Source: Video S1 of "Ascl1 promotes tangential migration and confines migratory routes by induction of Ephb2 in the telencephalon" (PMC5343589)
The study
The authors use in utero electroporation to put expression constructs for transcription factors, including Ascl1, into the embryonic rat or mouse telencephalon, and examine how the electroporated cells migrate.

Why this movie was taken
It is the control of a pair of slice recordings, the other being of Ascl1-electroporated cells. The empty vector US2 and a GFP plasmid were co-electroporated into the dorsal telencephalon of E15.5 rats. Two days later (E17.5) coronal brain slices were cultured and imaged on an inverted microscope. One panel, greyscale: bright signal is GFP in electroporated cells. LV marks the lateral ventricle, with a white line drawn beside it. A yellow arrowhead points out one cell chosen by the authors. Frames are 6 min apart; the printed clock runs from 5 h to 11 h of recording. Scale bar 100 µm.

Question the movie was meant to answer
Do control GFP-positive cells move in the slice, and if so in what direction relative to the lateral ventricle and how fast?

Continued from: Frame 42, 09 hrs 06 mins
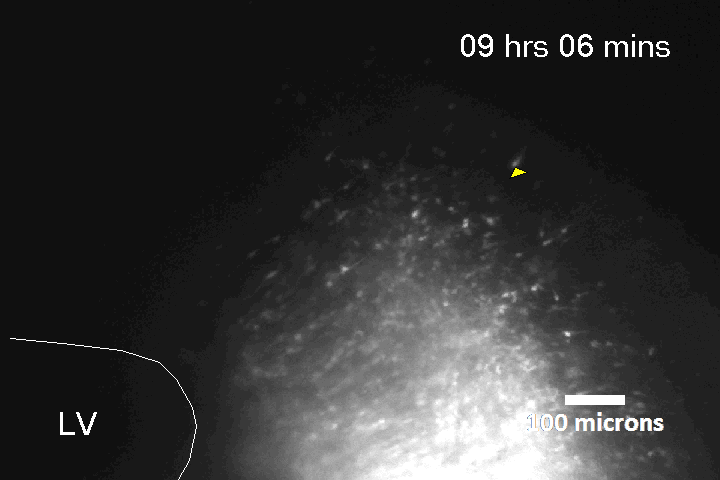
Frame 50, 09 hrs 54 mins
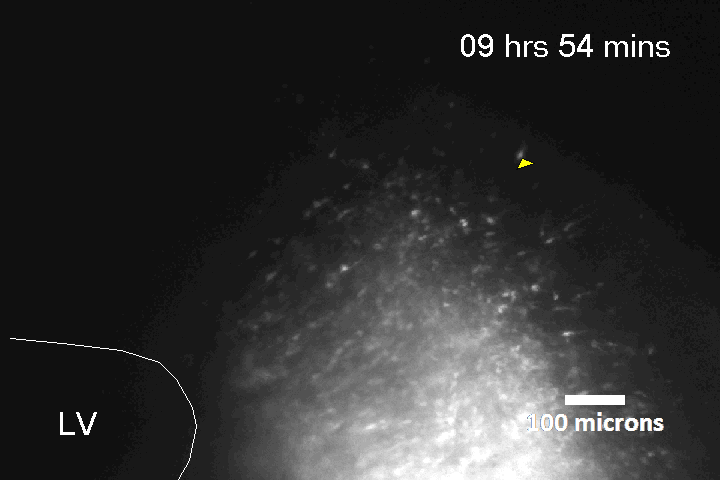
The control cell at the arrowhead has resumed clear migration toward the pia, away from the ventricle. Its soma advances about 16 µm in 48 minutes, near 20 µm per hour: slowly until about 09:24, then at roughly 30 µm per hour until 09:42, then slowing. The paired bodies deeper in shift by only 2-3 µm at most, so slice drift cannot account for it. The visible leading process shortens from about 30 to 20 µm because the soma gains more ground than the tip, which again favours the nucleus being drawn up an anchored process, although overall dimming may hide a faint tip. Since 05:00 the cell has travelled about 64 µm, averaging 13 µm per hour with rests.

It is not alone. The compact cell that had begun to stretch just pia-ward of the dense mass moves about 15 µm outward along its strand, most of it by 09:30. Two slender fringe cells, one dorsal and one lateral, each gain about 9 µm away from the ventricle. The ventricular flank spindle creeps about 4 µm the other way, and the slender cell with the bright spot stays parked, so migration remains asynchronous.

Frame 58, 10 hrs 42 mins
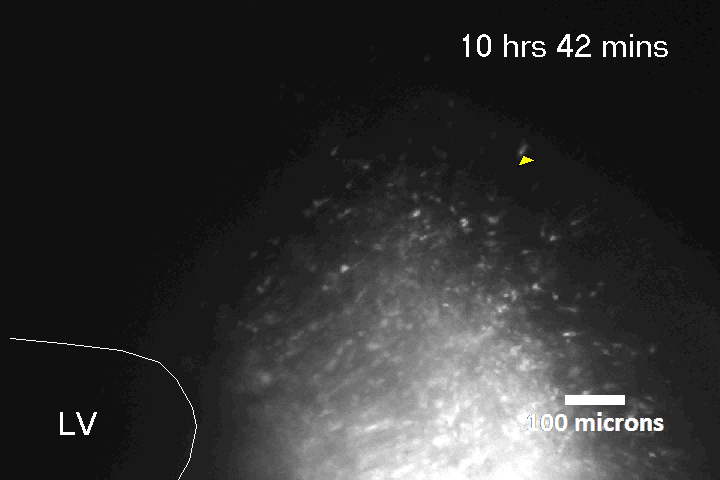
The control cell at the arrowhead has slowed again but keeps creeping toward the pia. Its soma gains about 7 µm in 48 minutes, roughly 9 µm per hour, in small increments without a clear jump. The visible leading process stays short, probably because the nucleus has been drawn far into it, although its tip is too faint to rule out defocus. Net travel since 05:00 is now about 71 µm. The two slender fringe cells continue outward, by about 9 µm dorsally and 12 µm laterally, and the compact cell that left the edge of the dense mass gains a similar distance.

The spindle on the ventricular flank does the opposite. From about 10:18 its body elongates, and by 10:30 it has two lobes about 20 µm apart, the leading one rounder and nearer the ventricle. The soma may be squeezing into a swelling of its ventricle-directed process, as in nucleokinesis; division is a less likely alternative that the frames cannot exclude.

The slender cell with the bright spot remains parked. The V-shaped cell beside the paired bodies keeps both arms, and its lateral arm reaches further out. The dense mass shows no visible exodus.

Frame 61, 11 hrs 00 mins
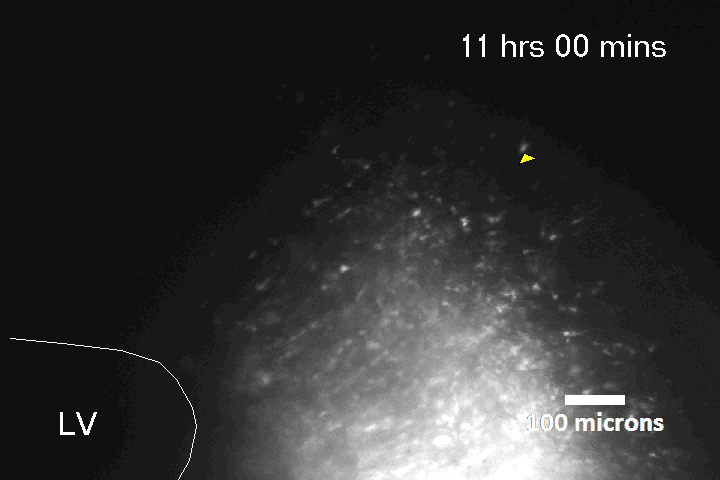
The control cell at the arrowhead ends the recording still migrating, and faster again. Its soma gains about 5-6 µm toward the pia in 18 minutes, near 19 µm per hour, while the paired bodies deeper in stay put. The cell also looks more compact, with little process visible ahead. The nucleus has probably moved far up into its leading process, though the tip may just be too faint to see.

The V-shaped cell beside the paired bodies keeps both outward arms and does not advance, which favours a branched leading process over a passing focus effect, but overlap remains possible. On the ventricular flank, the two lobes now read as one larger body nearer the ventricle with a tapering tail, which favours a soma that has stepped toward the ventricle over a division. The slender cell with the bright spot stays parked, and its outward process fades.

Over six hours the arrowhead cell has travelled about 76 µm away from the ventricle, averaging near 13 µm per hour with one jump near 50. In mouse slices, control neurons crossing the intermediate zone averaged 5-7 µm per hour (PMC3904877). Most followed cells moved little, so this rate describes a fast cell, not the population.

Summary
Radial glia at the ventricle produce cortical neurons, which in other work leave the germinal zones and climb radial fibres toward the pia, extending a leading process and then drawing the soma after it (PMC7644909). Here GFP marks empty-vector control cells, crowded deep in the wall and sparse toward the pia. The arrowhead cell moves outward from about 05:12, slows after 06:00 and nearly rests from 06:24 to 07:00 behind a leading process, well seen at 06:48. It advances again after 07:06, jumps about 11 µm at 07:36-07:48, creeps from 08:00, moves fast again from about 09:24 to 09:42, creeps, and speeds up slightly at the end. Its net travel is about 76 µm. A few other cells also move outward later: a dorsal fringe cell from about 07:00, and a lateral fringe cell and a compact cell at the edge of the dense mass from about 09:00. On the ventricular flank, one spindle-shaped cell moves about 50 µm toward the ventricle. The slice shifts locally by no more than about 3-4 µm. The deep mass changes in brightness, with no visible exodus.

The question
Partly answered. Control cells do move, and the arrowhead cell travels away from the lateral ventricle, toward the pia and roughly perpendicular to it, about 30 degrees off the line from the nearest drawn ventricular border. From 05:00 to 11:00 it averages about 13 µm per hour, with near-rests and a jump near 50 µm per hour; compare 06:48, 07:30, 07:54 and 09:54. Three other cells move about 30-40 µm away from the ventricle, at roughly 10-15 µm per hour while moving. Most do much less: the median net shift of cells followed for four hours or more is about 8 µm. Among those shifting at least 10 µm, more end farther from the ventricle than nearer it (about 40 against 24), but on the ventricular flank nearly all shift toward it, part of which could be tissue spreading. Cells in the saturated mass cannot be tracked, and this movie alone says nothing about Ascl1.

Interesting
First, the arrowhead soma at 11:00 lies about where its visible leading-process tip lay between 06:48 and 08:54. This could mean the nucleus was drawn up a stably attached process, as in terminal translocation. I am moderately confident, since a fainter tip may extend further. Labelling membrane, nucleus and centrosome in confocal slices, with myosin II or dynein inhibited, would test it.

Second, the flank cell has a fine process toward the ventricle from the start, becomes a spindle after 07:00, and moves along that process, with a two-lobed step at about 10:30. Control cells may therefore not all migrate outward. It could be a multipolar-stage neuron, since such cells are known to move sideways, up and down (PMC4231986), or a progenitor. The movement is fairly certain, the identity unknown; stage markers and a nuclear label would decide.

Third, a cell beside the paired bodies becomes V-shaped from about 08:30 and keeps both arms to 11:00 without advancing. It may be branching its leading process to choose a path. Confidence is low because neighbours may overlap; sparse labelling with three-dimensional imaging would decide.

